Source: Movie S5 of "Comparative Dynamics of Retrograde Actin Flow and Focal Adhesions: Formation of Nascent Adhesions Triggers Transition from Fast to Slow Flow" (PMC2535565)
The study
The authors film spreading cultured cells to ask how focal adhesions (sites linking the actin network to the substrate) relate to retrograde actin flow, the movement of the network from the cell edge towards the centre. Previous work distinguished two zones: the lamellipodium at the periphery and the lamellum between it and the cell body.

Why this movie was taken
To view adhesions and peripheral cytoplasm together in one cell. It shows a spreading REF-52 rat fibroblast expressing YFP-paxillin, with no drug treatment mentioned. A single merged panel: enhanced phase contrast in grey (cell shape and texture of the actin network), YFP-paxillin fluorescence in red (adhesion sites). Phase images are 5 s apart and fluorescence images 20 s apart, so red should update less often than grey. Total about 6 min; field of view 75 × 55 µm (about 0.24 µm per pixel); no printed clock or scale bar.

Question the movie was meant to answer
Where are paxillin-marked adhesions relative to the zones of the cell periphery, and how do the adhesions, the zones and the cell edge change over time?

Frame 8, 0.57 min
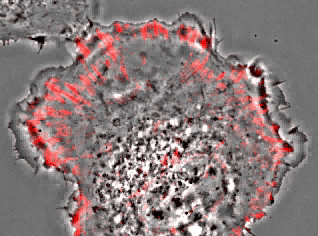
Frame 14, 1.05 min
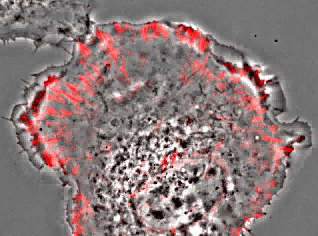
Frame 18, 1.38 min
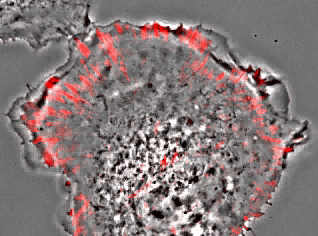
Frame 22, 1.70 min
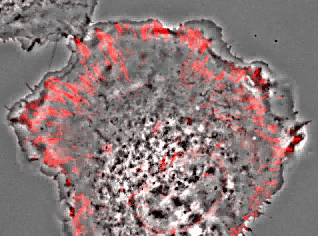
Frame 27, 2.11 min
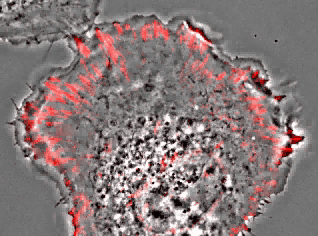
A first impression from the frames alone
A small phase-bright dot drifts steadily inward past stationary adhesions, a possible natural tracer of lamellum flow. Seen: a compact bright dot becomes distinct at about 0.5 min and moves almost straight inward, roughly 2.5-3 µm by 4.4 min. That is about 0.7 µm/min, estimated from the close-ups. Nearby paxillin streaks and a perinuclear paxillin streak hardly shift, so stage drift is unlikely. A second, fainter dot nearer the lower right flank also moves inward by about 1 µm between 3.8 and 5 min, then nearly stops. Known: lamellum actin moves slowly rearward. Inference: the dots may be vesicles caught in that network, so a flow estimate could be extracted although the notes treated flow as unmeasured.

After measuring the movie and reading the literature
Bright bodies drift inward at differing speeds
Four small bright bodies, possibly vesicles, move inward in one spreading fibroblast; two end near the slow flow speed the authors already measured, but the other two outran the material beside them, so such bodies cannot be trusted as flow markers on their own.

A fibroblast spreading on glass pulls its actin network slowly inward past nearly fixed adhesions. The first reader noticed a bright dot drifting inward and suggested it as a natural marker of that flow. What such a claim needs - an actin or membrane label, or blebbistatin on the same bodies - is absent from this movie, so identity and mechanism remain untested.

The dot is real. I followed it through frames 7-59 as one object. It moves 3.0 µm almost straight inward by frame 55, averaging 0.64 µm/min. Debris on the glass drifts at most 0.014 µm/min, and nearby paxillin shifts at most 0.6 pixel along the dot's path while the dot moves 13. But the motion is not steady: it begins at 1.7 µm/min beside the adhesion row and slows within about a minute to 0.4-0.6. The second dot goes from 1.55 to 0.67 to 0.50 µm/min; it slows rather than nearly stopping.

Is it a flow marker? Only for the first dot did I measure texture alongside. Early, the dot is about twice as fast. Later, the agreement is loose: about 0.5-0.6 against 0.2 µm/min in frames 30-44, then 0.4 against 0.6-0.7 in frames 44-58. The texture method underestimates fast motion, so these ratios are approximate.

Two more bodies argue against general use. A larger one appears as a ring under the edge, condenses, and moves at about 2.3 µm/min before nearly halting, while neighbouring texture moves at 0.25-0.9. In S6, apparently an enlargement of the same cell, another moves at 1.23 µm/min overall while nearby texture stays around 0.5-0.65. Both tracks contain jumps where the ring changes shape. So 2 of 4 bodies, all in one cell, outran their surroundings, and 2 of 4 ended near the known slow speed. I saw no comparable bright dot in four other movies, sampled sparsely.

The likeliest explanation is ordinary: vesicles taken in near the ruffling edge, the first dot perhaps carried later by the slow network. Motor transport remains a serious rival.

The premise that flow was unmeasured is wrong. Fig. 2A shows what is evidently this cell, with slow flow at 0.5 and adhesion sliding at 0.15 µm/min. The bodies are visible in that still but unmentioned in the text I read and searched. Inward passage of new macropinosomes through peripheral actin is already described (PMC8590015). What is left is a small caution about using individual bright bodies as flow markers. Low interest.

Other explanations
1. Motor-driven transport throughout, with chance agreement to flow speed: about 0.25. For: the large body's 2.3 µm/min and near-stop, the variable S6 speed, and dot 1 not following texture changes after frame 30. Against, dot 1 only: smooth straight track without clear runs or reversals above noise; 5 s sampling cannot exclude slow motors.
2. All bodies are faithful tracers and flow is locally fast behind adhesions: about 0.1. For: texture near dot 1 is faster early; texture tracking underestimates fast motion. Against: 2 of 4 bodies outran neighbouring texture.
3. A body on the upper surface or debris carried by the membrane: about 0.1; the movie gives no height, and dots 1 and 2 show no ring.
4. Drift, focus or codec artefact: below 0.01.

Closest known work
PMC2535565 (source; opened in part) is the nearest: same cell, same inward flow at 0.5 µm/min past nearly fixed adhesions, by phase kymograph. Left as new: only the speeds of four individual bright bodies in one cell, two of which do not match adjacent texture.
PMC8590015 (opened; only its abstract passage returned): new macropinosomes pass through peripheral actin and move towards the cell centre. Same kind of movement; no speed comparison obtained.
Abstracts only, not opened: PMC5299216 (beads on the lamellipodial surface move rearward with actin turnover); PMC7759381 (organelles in frog egg extract move inward in a burst, then mostly halt); PMC8355319 (macropinosomes form from ruffles).

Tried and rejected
Texture correlation in the granular zone (x 225-243) and at lag 10 gave low correlations or implausible sideways vectors and was not used. An automated bright-spot census returned mainly slow or static granules and neighbouring-cell texture, many at -0.5 to 0.5 µm/min with no uniform inward drift; its long tracks include dot 1 (0.58) and the large body (1.56 averaged over its stop). First speck controls used wrong positions; redone in a check. The phase-correlation value at frame 51 was treated as an aliasing failure, since specks tracked in a check do not drift. Dot 1 after frame 60 is lost in texture. Eight literature searches found no paper comparing phase-bright vesicles with lamellar flow.

